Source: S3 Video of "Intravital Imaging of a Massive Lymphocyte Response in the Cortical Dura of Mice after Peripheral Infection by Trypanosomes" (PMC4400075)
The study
The authors infect mice by intraperitoneal injection with Trypanosoma brucei brucei, the parasite group responsible for sleeping sickness, and use two-photon microscopy to look at parasites and immune cells in the coverings of the brain and in the brain itself. Most imaging is done in living, anaesthetised mice through thinned skull over the cortex.

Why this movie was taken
Imaging through the skull reaches only superficial tissue, so a deeper region was examined in a slice. This is the paper's only ex vivo video: ventral brain in a 1 mm slice from a mouse 36 days after infection, perfused through the heart before slicing. The slice was superfused with glucose-containing saline. Red: mCherry, expressed by the trypanosomes. Blue: host cell nuclei, labelled by furamidine (a DNA-binding dye) injected intravenously beforehand. Simultaneous excitation at 800 and 1040 nm. Single panel, 2.56 frames/s; the printed clock runs from 0 to about 11.4 s. Frame width 212 µm, so the unlabelled scale bar is about 20 µm. The caption does not give the mouse or parasite strain, or mention a vessel marker.

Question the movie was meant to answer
Are trypanosomes present in this region of the brain at this stage and, if so, where are they and what do they do?

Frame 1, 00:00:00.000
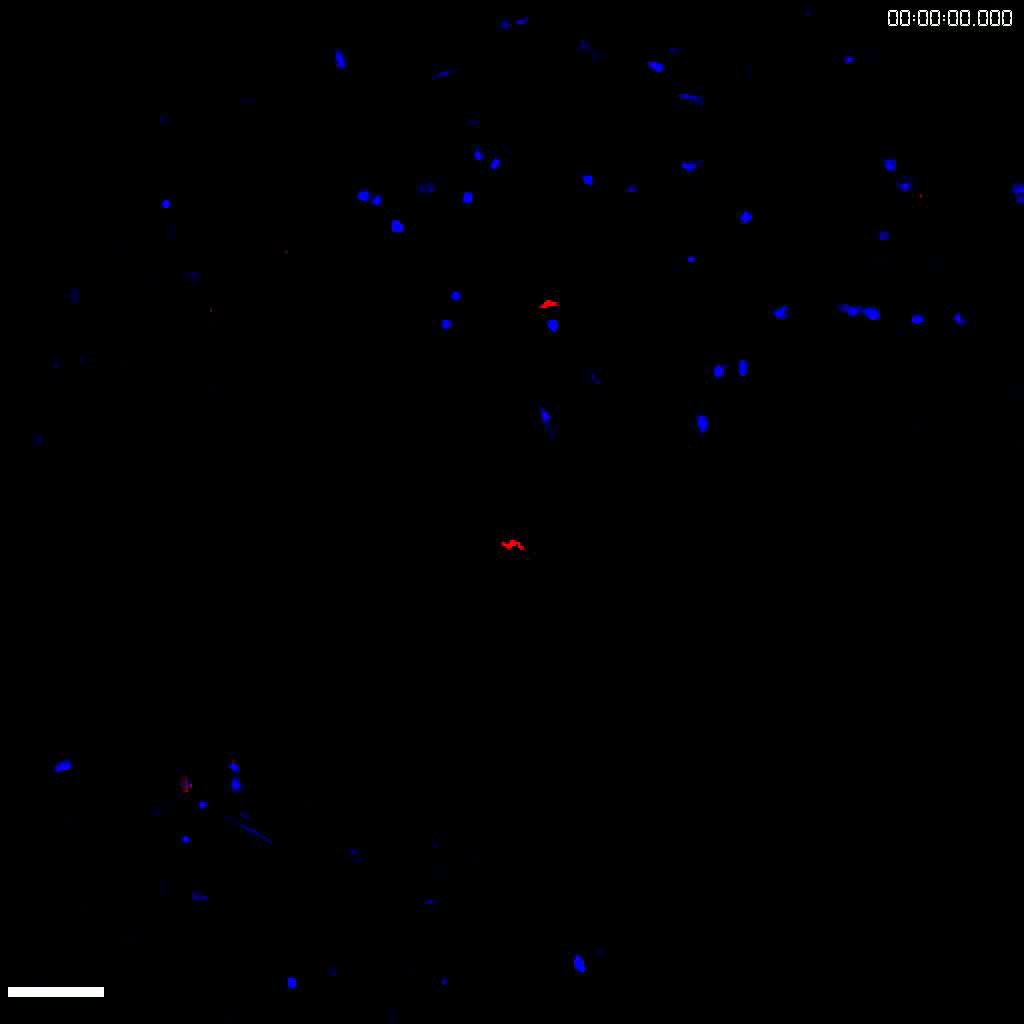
This slice of ventral brain from a mouse 36 days after infection contains trypanosomes: two bright mCherry-positive bodies and a fainter one beside a group of host nuclei. *T. brucei* lives outside host cells, and its flagellum, attached along the cell body, drives it with travelling waves. In other work it reaches the brain by crossing vascular barriers, although its routes and niches there are debated. Perfusion and slicing have ended blood flow, so sustained beating would have to come from the parasites, whereas shared drift could come from the superfusate.

Furamidine marks host nuclei, some elongated or in short rows, probably endothelial cells or pericytes along capillaries. One parasite lies close to a nucleus. Another has a zigzag outline, as expected of a bent, beating cell, in a broad zone without labelled nuclei. That zone could be a fluid space, or parenchyma whose nuclei the intravenous dye did not reach, and without a vessel marker neither parasite can be placed inside or outside a vessel.

By the stated scale the bodies span only about 5 µm, against roughly 20 µm for a whole trypanosome, so they may be partly out of plane; the nuclei also measure small, so the calibration may be off. Coming frames will test whether these parasites are alive, and whether they travel or wriggle in place.

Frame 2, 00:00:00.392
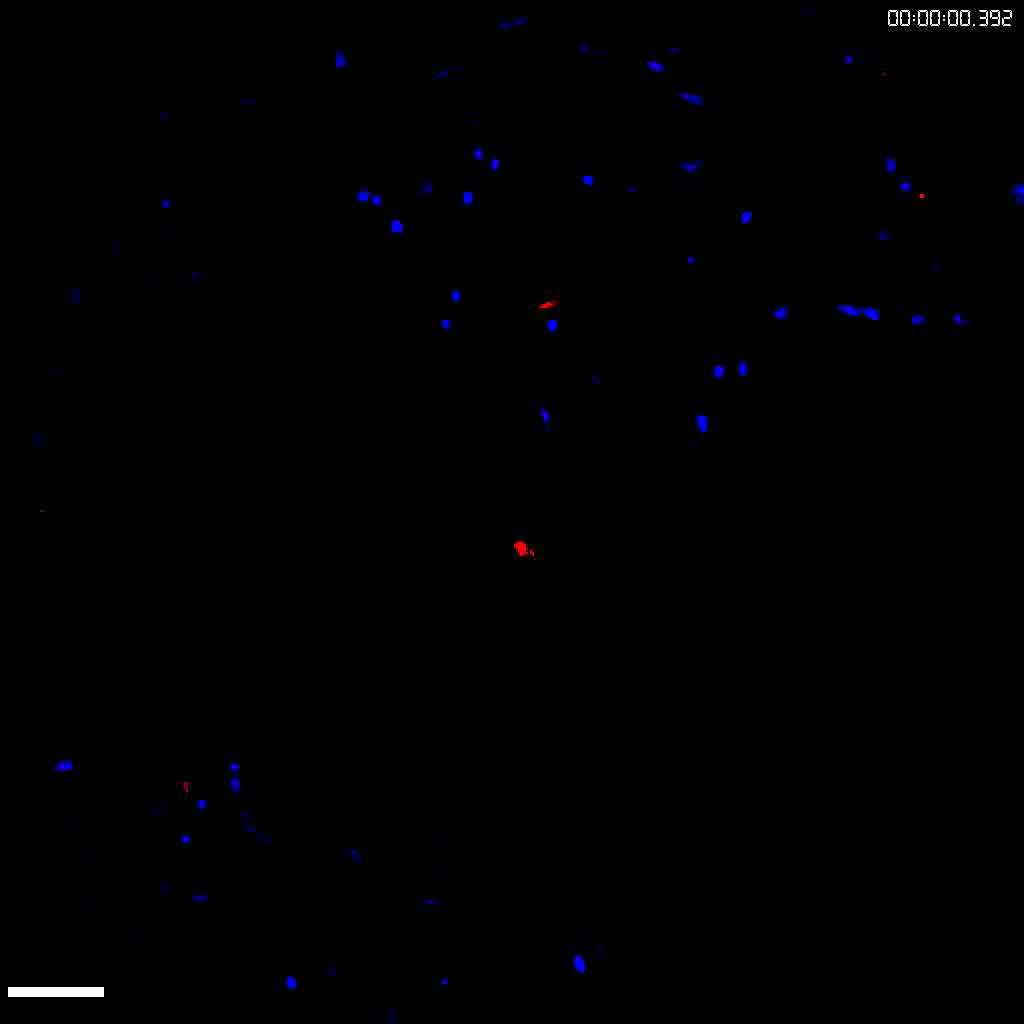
The parasite in the zone without labelled nuclei is probably alive and beating. Within 0.39 s its zigzag outline has become a compact body with a thin projection, while the host nuclei hold their positions, so movement of the slice cannot explain the change. Flow could shift or tumble a loose cell, but active bending explains the refolding better. The compact part may be the cell body folded or turned end-on, and the projection its slender, flagellum-bearing anterior end, though the two ends cannot be told apart here. Its centre moved only about 2 µm, which reshaping alone could produce, so this is not yet evidence of swimming.

The parasite beside the nucleus narrows slightly but stays put, perhaps beating gently or held by tissue. In other work trypanosomes beat many times per second, so several beats probably pass unseen between frames. A tiny mCherry spot near other nuclei brightens, possibly part of another parasite entering the focal plane, but it could be noise.

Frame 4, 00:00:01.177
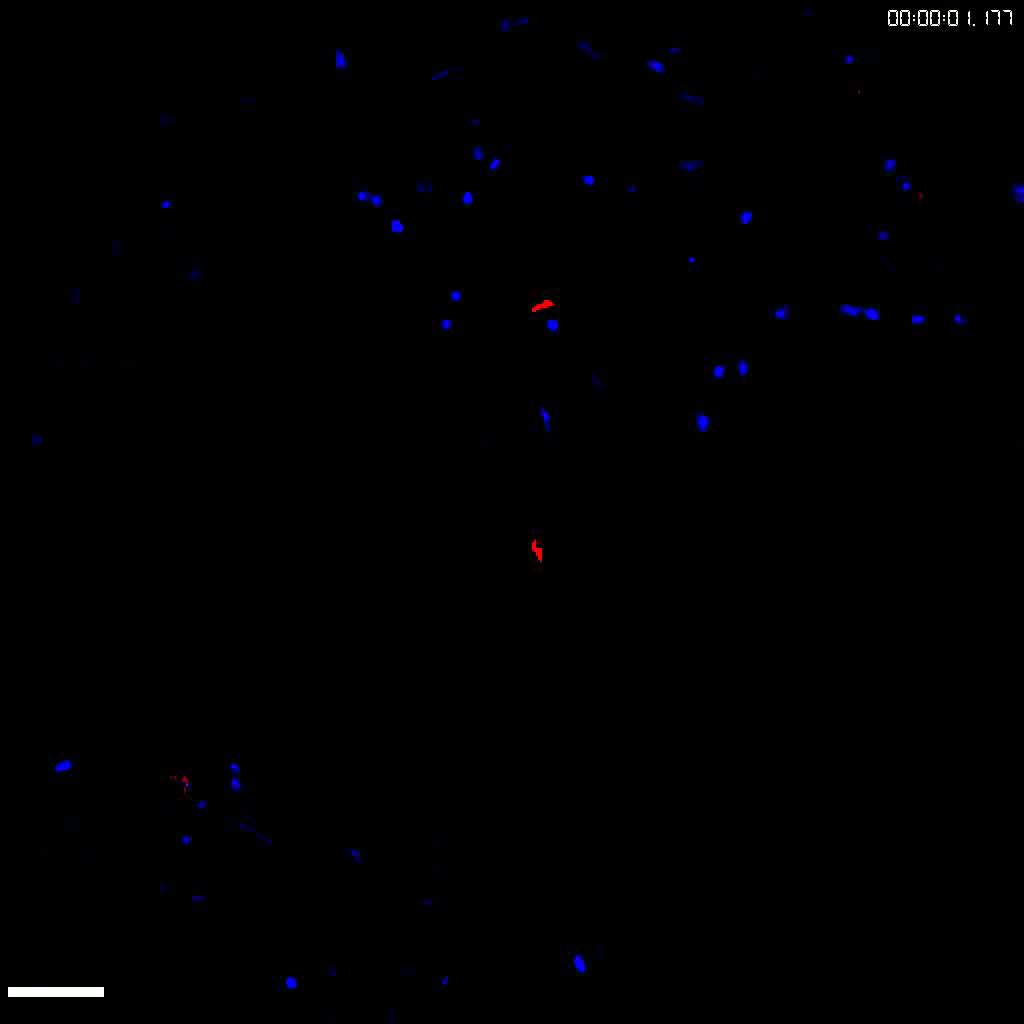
The parasite in the zone without labelled nuclei keeps deforming and is now also shifting slowly. It rounds up, then stretches into a kinked body, while its centre moves a further 1.5 to 2 µm per frame in nearly the same direction as its first step. The three steps add up to about 5 µm in 1.18 s by the stated scale, roughly one visible body length. Random reshaping would not readily add up in one direction, so slow swimming is now more likely than wriggling on the spot, perhaps slowed by surroundings that give it little room. It moves toward the side where its thin projection lay, which would fit flagellar-tip-first swimming, but the two ends still cannot be told apart.

The parasite beside the nucleus is not static, as it seemed earlier: one end reaches about 2 µm further out and its body becomes longer and bent, while the other end and the nucleus hold position. It may be unbending or bringing more of itself into focus, and small brightness changes among nuclei allow a slight focal shift. Its extension is opposite to the other parasite's displacement, which argues against shared superfusate drift and favours independent beating.

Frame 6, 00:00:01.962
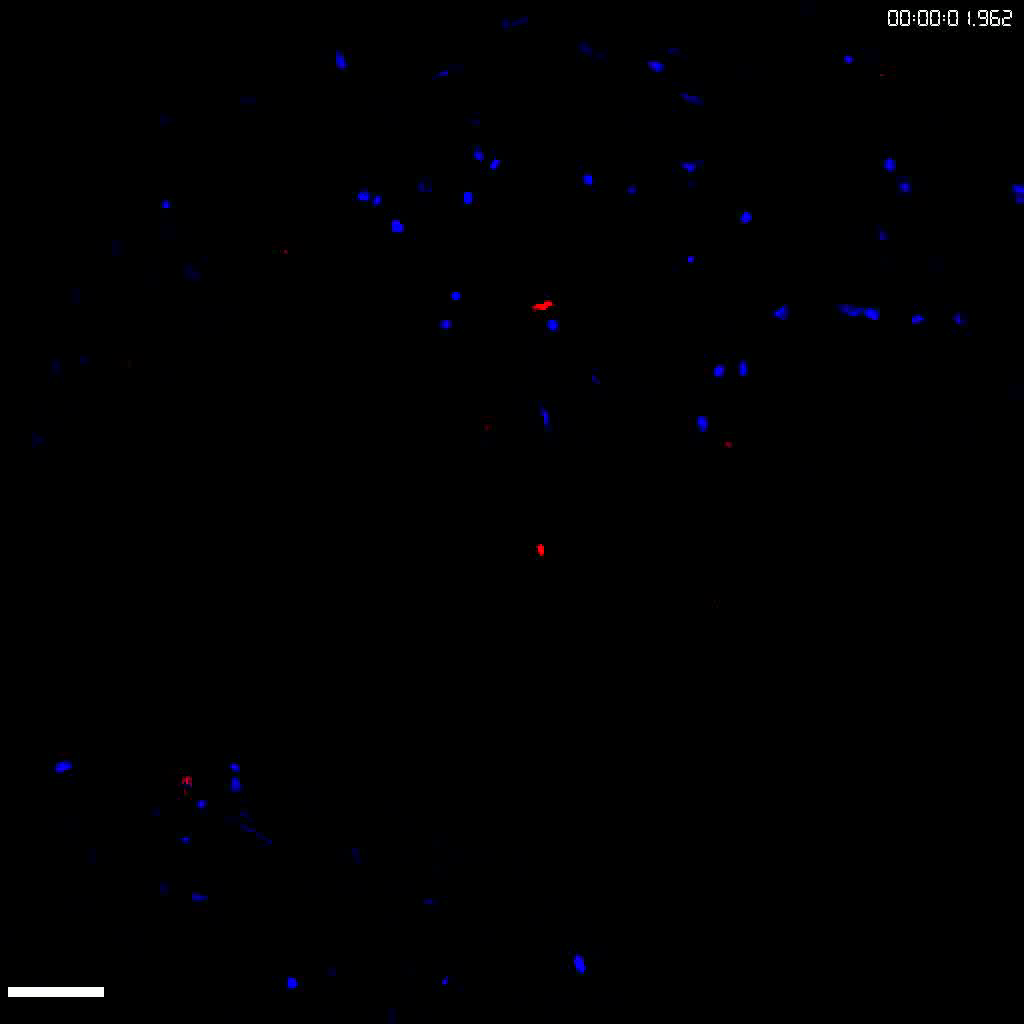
The parasite in the zone without labelled nuclei stops advancing and turns. Its kinked body broadens and shifts about 1 µm across its former course, then contracts to a spot under 3 µm long and moves about 1 µm back. It nevertheless stays nearly 6 µm from where it started, about one visible body length, so it has travelled rather than only wriggled on the spot. The short profile probably means the cell has folded or turned nearly end-on, leaving much of its length outside the optical section. Strong shape change during a halt would fit a cell that meets an obstacle or one that is reorienting.

The parasite beside the nucleus pulls back slightly at the end that had reached out and bends into a shallow S, still next to the same nucleus. This back-and-forth favours bending over directed movement or one-way focal drift.

The faint third parasite nearly disappears, then returns at the same site, perhaps by flexing through the focal plane, though its signal is close to the detection limit. Other weak mCherry spots, one of them at the margin of the nucleus-free zone, cannot yet be called swimming parasites.

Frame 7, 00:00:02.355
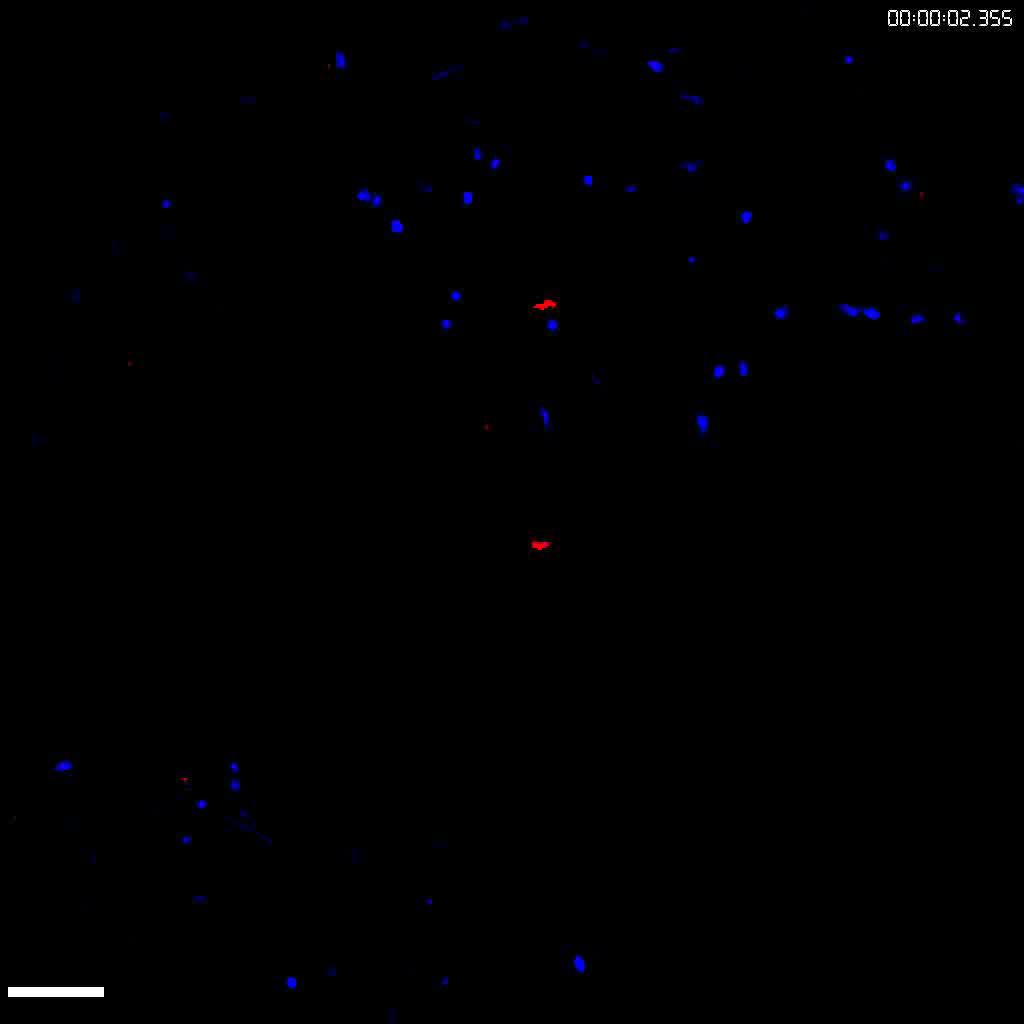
The parasite in the zone without labelled nuclei reopens from its compact spot into a shallow V about 4 µm long, lying nearly at right angles to its previous long axis. Its centre moves only about 1 µm, but in the same direction as in the step before, while the neighbouring nuclei stay put. Recovery of length shows that the short profile was a passing posture, not the cell rounding up or leaving the plane. In other work, flagellar waves normally run from tip to base and occasional reversed beats reorient the cell [PMC6737910]. Such a turn could explain the new axis and course, but the beat itself is too fast to resolve here, and a different stretch of the body may simply have come into focus.

The parasite beside the nucleus barely changes. One end reaches under 1 µm further, little more than flicker, so it is either moving less or more constrained.

The third parasite shrinks to a faint speck at its usual place. The weak mCherry spot at the margin of the nucleus-free zone persists unmoved, some 27 µm from the parasite in that zone and so not part of it. Others vanish or appear, and all remain unidentified.

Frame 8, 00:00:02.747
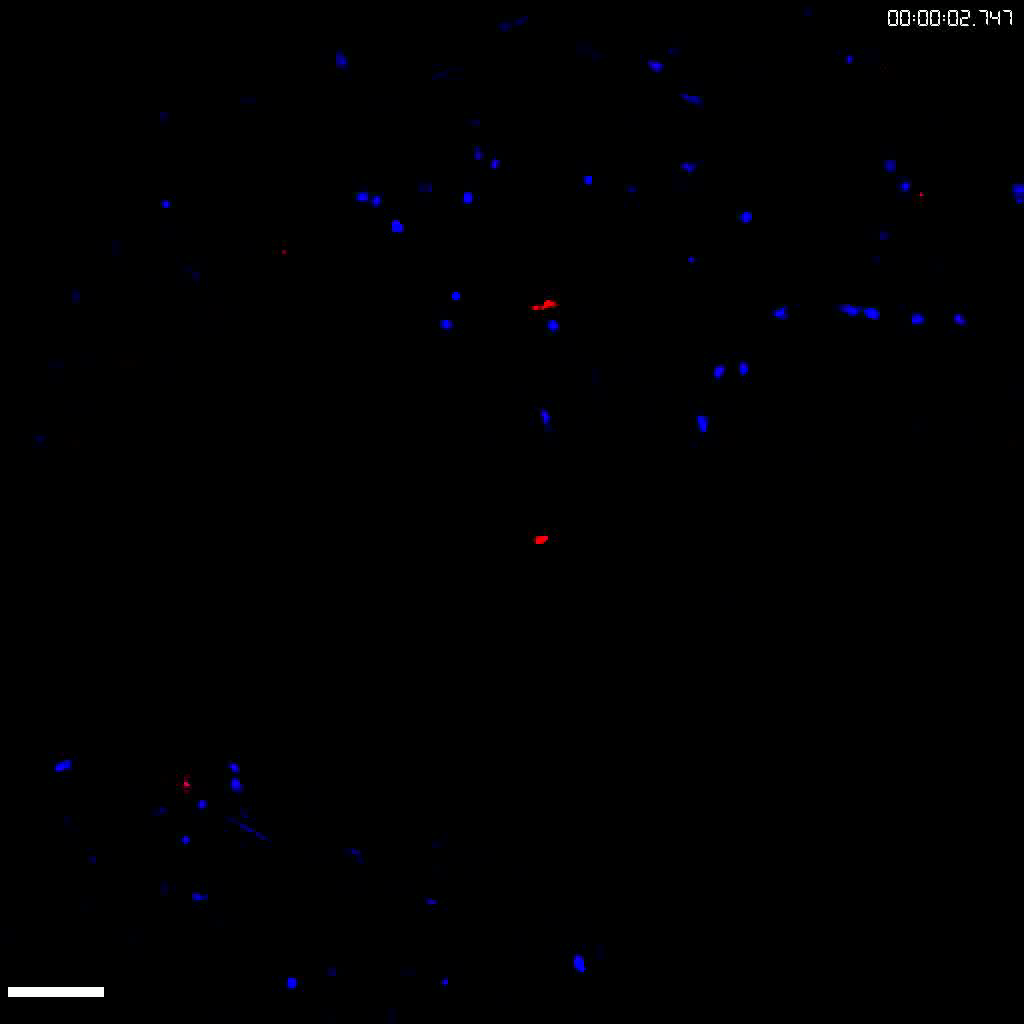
The parasite in the zone without labelled nuclei folds up again: its shallow V shortens from about 4 to about 3 µm and thickens, while its centre moves just over 1 µm. This is its third small step in one direction, about 3.3 µm in 1.18 s, at nearly a right angle to its first course. A cell that refolds twice within a second while its path curves is probably swimming slowly with strong bends. Passive drift is less likely, because the flow would have had to change direction while the nuclei stayed still. Tight surroundings could slow and deflect it, but none are visible.

The parasite beside the nucleus keeps both ends almost fixed, but its middle thins, separating a slender stretch from a thicker one. This may be a bend passing partly out of focus, so the cell is probably still flexing gently.

The third parasite reappears at its usual place, now drawn out roughly across its previous faint outline. Flexing would explain this, but a thin, elongated host nucleus nearby, probably endothelial, also sharpens, so a small local focus change may contribute. It remains the weakest evidence for motility.

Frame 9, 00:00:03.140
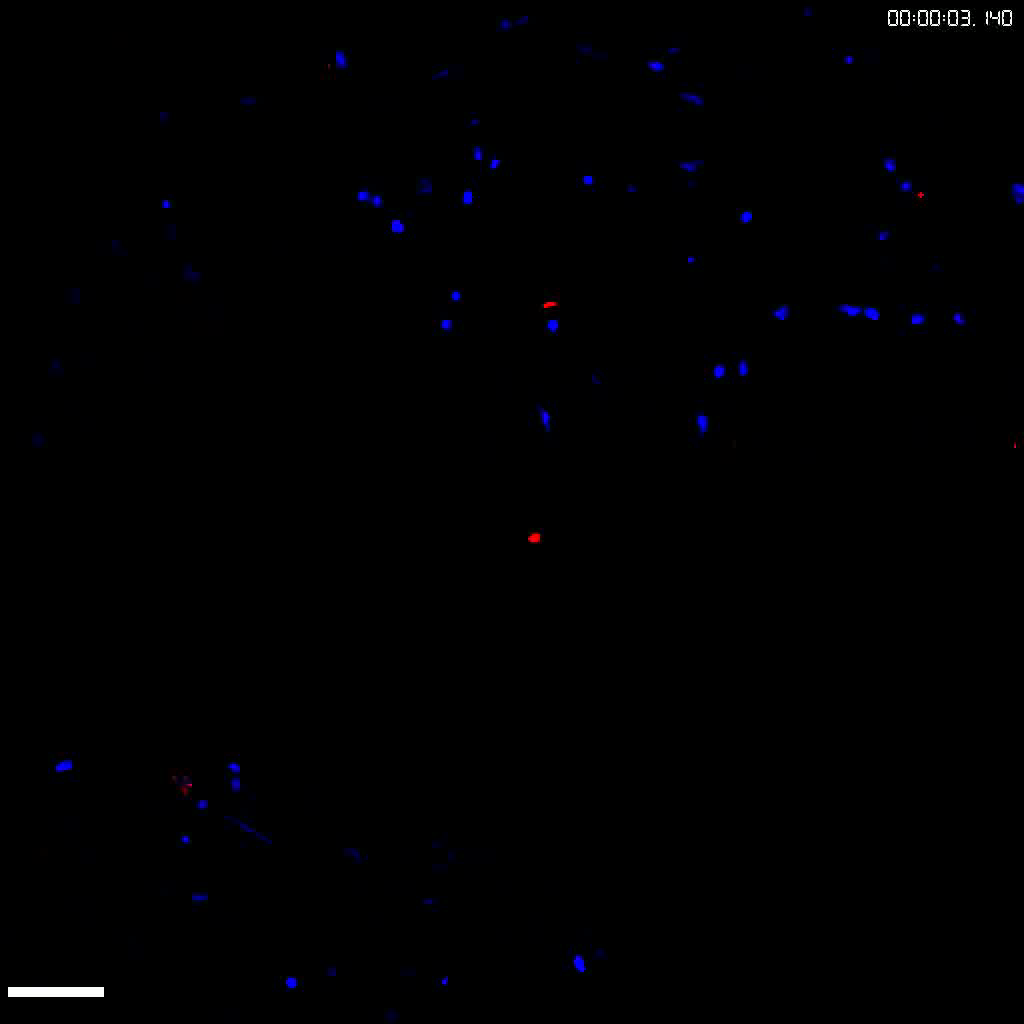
The parasite beside the nucleus now shows its largest change so far: the slender stretch beyond its thinned middle disappears, cutting its visible length from about 5 to under 3 µm. The thicker part stays put and the adjacent nucleus looks the same, so a general loss of focus is unlikely. The cell has probably swung that half out of the optical section or folded it back. This supports active bending at a fixed site, and weakens my earlier suggestion that it was moving little.

The parasite in the zone without labelled nuclei stays compact and changes course again: its centre shifts about 1.4 µm, now back toward the side from which it came.

The third parasite breaks into faint specks around its usual place, as a thin cell flexing at the edge of focus might, though noise could do the same. A persistent mCherry spot beside a pair of nuclei brightens without moving, but host nuclei next to it brighten too, so a slight local focus change may explain it.

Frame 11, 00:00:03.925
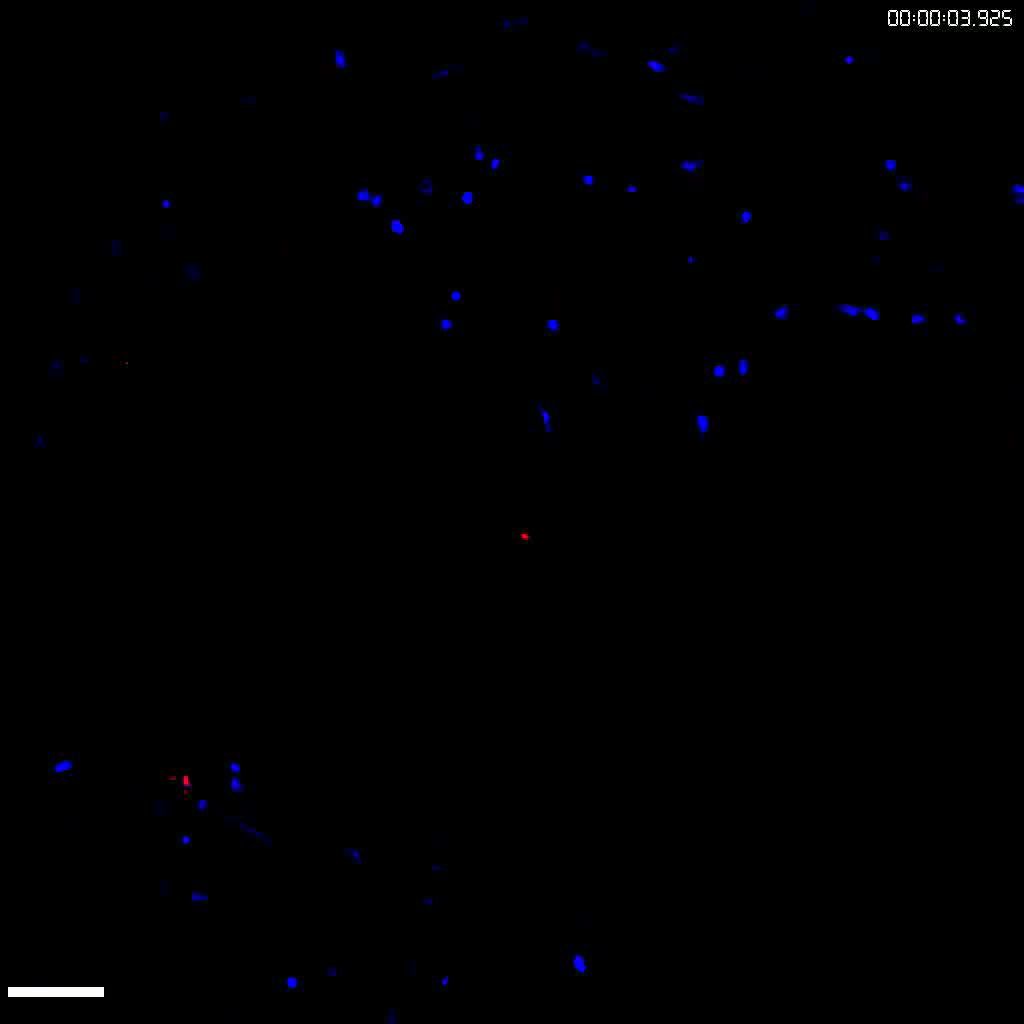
The parasite beside the nucleus leaves the optical section. It first regains its slender end, lengthening from about 3 to 4 µm, and then vanishes completely within 0.39 s while the adjacent nucleus stays sharp. A few other nuclei change brightness, so focus may shift slightly, but too little to remove a bright cell. It has probably swung or swum up or down, since no matching body appears nearby in this plane. This qualifies my "fixed site" reading: the cell may have come free, or only flexed out of view, and its return would support the latter.

The parasite in the zone without labelled nuclei shrinks to a spot about 2 µm long, probably end-on or mostly out of plane, and shifts about 2 µm over two more steps toward its starting side. With the previous step it has come back over 3 µm in 1.18 s, further than so short a profile could shift by reshaping alone. Slow travel along a curved path is therefore likelier than bending on the spot.

The third parasite brightens into a short rod at its usual place while nearby nuclei hold steady, which makes noise a less likely explanation and flexing through focus more plausible. The weak mCherry spot beside the pair of nuclei disappears and remains unidentified.

